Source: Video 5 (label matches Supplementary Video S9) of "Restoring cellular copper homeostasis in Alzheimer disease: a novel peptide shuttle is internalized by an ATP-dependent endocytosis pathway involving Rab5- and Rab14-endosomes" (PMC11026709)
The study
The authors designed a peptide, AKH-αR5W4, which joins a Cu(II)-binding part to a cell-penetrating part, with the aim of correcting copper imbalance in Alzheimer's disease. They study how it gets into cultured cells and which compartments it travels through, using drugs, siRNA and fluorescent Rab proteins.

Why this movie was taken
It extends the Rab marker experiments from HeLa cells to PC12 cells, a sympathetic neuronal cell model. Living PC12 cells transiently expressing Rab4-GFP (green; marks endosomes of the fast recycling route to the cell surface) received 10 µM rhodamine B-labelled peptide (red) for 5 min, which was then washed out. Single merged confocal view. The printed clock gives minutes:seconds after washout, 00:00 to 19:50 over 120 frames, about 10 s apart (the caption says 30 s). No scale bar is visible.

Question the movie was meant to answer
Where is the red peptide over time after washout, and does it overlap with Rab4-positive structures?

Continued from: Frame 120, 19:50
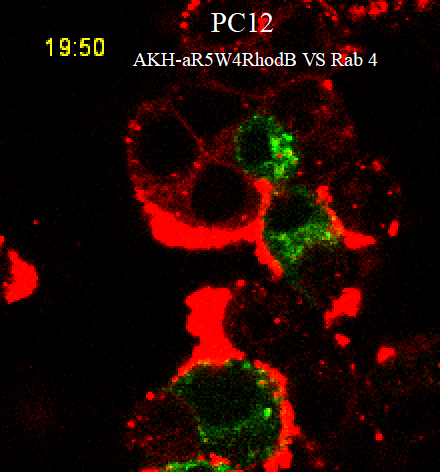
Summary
PC12 cells take membrane and bound cargo into early endosomes, from which Rab4 helps return part of it quickly to the surface. At washout (00:00), peptide outlined cell contacts and formed thick deposits on some exposed faces, with only faint specks and haze inside cells. Those deposits were still the largest pool at 19:50, and nuclei stayed dark, so the cells neither shed nor internalised most of it.

A smaller pool did enter. Haze around the nuclei of the two unlabelled cells above the large deposit rose gradually, about doubling by 05:00 and reaching 2.5 to 3 times its starting level, while their nuclei and the medium did not brighten.

In the uppermost Rab4 cell, Rab4 gathered on fewer, larger endosomes. A ring around 05:40 held only weak peptide; clearer peptide-centred ones appeared at 10:50 and 12:10, and mixed signal was present in every frame from 14:00 onward. Roughly 1% of its bright Rab4 area carried peptide at first and nearly 20% at the end, so peptide probably entered some Rab4 compartments over minutes.

Sudden shared changes, such as those around 02:20, 05:40, 09:30, 12:30 and 18:10, were probably focal shifts, not bursts of uptake or recycling. The isolated cell's changing cap probably reflects tilting.

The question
The movie answers it largely. Peptide lies mostly on cell surfaces and contacts throughout (00:00 to 19:50), with a growing pool of cytoplasmic specks and haze, and none evident in nuclei.

Overlap with Rab4 starts low and increases. The best evidence is Rab4-rimmed endosomes with peptide centres in the uppermost cell, continuously mixed from 14:00 to the end. The gain holds when similar slices are compared, and equally bright Rab4 early on carried almost no peptide signal, so neither focus nor leakage between signals explains it. Overlap also rises in the middle and bottom cells, but there it often abuts the coat or follows focus (09:30, 12:30, 14:00), so it is ambiguous. Most Rab4 signal stays unmixed. One focal plane, saturated signal and few expressing cells limit exact amounts, and return to the surface is not shown.

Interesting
1. Peptide deposits cover some cell faces thickly for 20 min, and the cells above the largest one gain the most internal haze while the medium stays dark. Surface-held peptide may act as a slow reservoir, perhaps aggregated on sugar-rich patches or trapped matrix. The persistence is clear; the cause is a guess. Heparinase treatment, a membrane marker and a heparin wash could test it.

2. Rab4 endosomes in one cell enlarge as their peptide increases, while the bottom cell's bright Rab4 area changes little. Peptide load might slow recycling, or Rab4 overexpression might swell endosomes regardless. I am moderately sure of the enlargement, less of its cause. Endogenous Rab4 labelling with and without peptide, imaged in rapid z-stacks, would separate these.

3. The rising haze around nuclei is well supported, but its compartment is unknown: vesicles too small to resolve, or peptide released into the cytosol. The dark nuclei favour vesicles or bound peptide, since a small free peptide should also enter the nucleus. Quenching surface dye, z-stacks and lysosome or galectin markers could test it.

